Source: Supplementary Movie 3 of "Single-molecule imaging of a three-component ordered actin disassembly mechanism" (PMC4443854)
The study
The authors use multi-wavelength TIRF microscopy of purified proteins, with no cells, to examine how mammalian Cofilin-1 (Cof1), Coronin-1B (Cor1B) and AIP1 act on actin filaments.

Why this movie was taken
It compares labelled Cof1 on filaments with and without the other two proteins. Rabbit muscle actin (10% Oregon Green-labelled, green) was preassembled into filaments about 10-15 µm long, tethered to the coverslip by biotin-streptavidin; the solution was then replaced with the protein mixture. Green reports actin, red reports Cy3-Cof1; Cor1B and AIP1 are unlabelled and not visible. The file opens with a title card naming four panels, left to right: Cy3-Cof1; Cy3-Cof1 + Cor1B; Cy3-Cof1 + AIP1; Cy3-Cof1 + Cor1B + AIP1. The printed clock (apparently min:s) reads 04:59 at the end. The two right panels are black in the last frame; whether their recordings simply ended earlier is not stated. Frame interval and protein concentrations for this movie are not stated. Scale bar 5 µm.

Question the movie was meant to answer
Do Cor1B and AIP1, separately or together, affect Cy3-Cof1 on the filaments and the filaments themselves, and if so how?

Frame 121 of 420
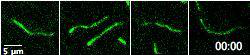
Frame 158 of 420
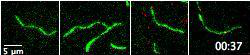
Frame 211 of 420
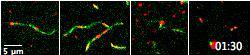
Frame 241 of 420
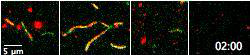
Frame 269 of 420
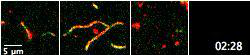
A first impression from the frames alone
The decorated arm shortens mainly from its newly cut end, and does so very fast. Seen: between 0:47 and 0:59 the arm goes from roughly 6 to roughly 4 µm (by eye against the scale bar). The outer tip stays almost in place while the gap-facing end retreats about 2 µm, and later shrinkage is slower. Established: a micrometre of actin filament holds about 370 subunits, so this is several tens of subunits per second, far above spontaneous end loss. Inference: the severed end is consumed by one-ended bursts or a run of closely spaced cuts that starts at the new end. This is more specific than general dismantling, and polarity could decide which arm shrinks this way. Part of the shortening could be pivoting or release of a loose inner segment.

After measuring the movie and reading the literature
Cut filament end folds, then loses pieces
In one cut actin filament, the free end that seems to retreat very fast first bends back on itself, and by the time it looks a third shorter roughly two thirds of the missing stretch has been lost, in a way that looks like pieces coming off and not a steadily shrinking end.

First, what went against me. I had concluded that this arm mostly folds and hardly loses actin. A direct test of actin content does not support that for the whole interval: by frames 177-180 only 0.32 [0.08-0.55] of the green from the vacated stretch is still there. About two thirds is really gone.

An actin filament in cofilin, coronin and AIP1 breaks at about 0:41. Between 0:47 and 0:59 the gap-facing edge of the outer arm moves about 2.2 µm on the printed bar, while the outer tip stays within a pixel. The first reader saw that correctly, in the one arm available.

The fastest part is not simple retreat. At frames 172-176 the inner tip curls, swings down and becomes a hook, and a knob about 1.5 times brighter than before forms at the bend. Across this jump 0.93 [0.84-1.04] of the green remains where pure loss predicts 0.69. The outer arm, which should be constant, rises to 1.23 in the same frames, so the exact retained share is uncertain. The hook itself does not depend on it.

Loss follows. The knob disappears at frames 184-188 with little change in length, and by 186-189 nothing of the missing stretch remains. At the same gap the opposite arm's tip vanishes within two frames. I infer that pieces come off by severing, but whole-piece release was not resolved. From frame 184 the outer tip recedes more than the inner end, so one-sidedness does not last.

In other movies, judged by eye, 0 of 4 shows steady fast retreat. In Movie 8 facing ends persist for over a minute; in Movie 5 whole pieces are lost and an AIP1-tipped fragment lasts minutes; Movies 1 and 2 are uninformative. In the main movie a cut piece swings freely in the cofilin-only panel and one appears doubled up in the cofilin plus AIP1 panel.

The paper marks these facing ends as severing in Fig. 2e and skips the hook between tiles. It states that no bursts were seen, while a review describes bursting by the same proteins as published. Seen: a fold and an inner-side loss in one arm. Untested: cause, polarity, generality. This is ordinary severing with a fold that exaggerates its speed, and of low interest.

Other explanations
1) Run of closely spaced cuts without an important fold. For: whole-interval green; red blob beside the arm at frame 176. Against: visible hook and knob. 0.12.
2) One-ended burst or continuous fast end loss. For: inner edge moves first, outer tip fixed. Against: green is largely kept during the fastest step, the loss comes later, and the outer tip then recedes more than the inner. Not excluded for the first 0.8 µm (frames 167-171, green about -10%). 0.07.
3) Fold only, with dimming rather than loss. Against: the outer arm does not dim through frame 184 (ratio 1.09-1.23), so bleaching alone does not explain the inner loss. 0.04.
4) Tilt, drift, focus or codec. Against: outer tip fixed; empty-box null flat. 0.02. Display gamma is unknown and could bias intensities.

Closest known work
Nearest opened: PMC4443854 (source). Same filament and mixture; severing at the facing ends is marked, bursts are denied. Left over: only that one arm folds between two printed tiles and loses its inner side first, in 1 of 1 arm.
PMC10638096 (review, opened at passages): describes published "catastrophic bursting" from filament ends by cofilin, coronin and AIP1 (Kueh 2008, Tang 2020), so the first reader's idea is already in print.
PMC2483518 (Kueh 2008) and PMC7504925 (Tang 2020): tried, not available.
PMC6876572 and PMC6876575: abstracts only; fast pointed-end loss with CAP, not in this mixture.

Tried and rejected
My first version said the shortening was mostly a fold and classed it as an artefact. The content test went against that for the whole interval, so I withdrew it and kept the fold for the fast jump only. The earlier statement that a pure loss would cost a quarter of the green in the jump is replaced by the measured prediction, 31%.
Skeleton and mask contour lengths shorten too, but cannot resolve a hook 2-3 px wide.
Red sums cannot test conservation alone, because cofilin is still binding.
Not runnable here: raw two-channel kymograph, polarity, many filaments, AIP1 position. No subunit rate is given, because the loss is not continuous and the scale is uncertain.

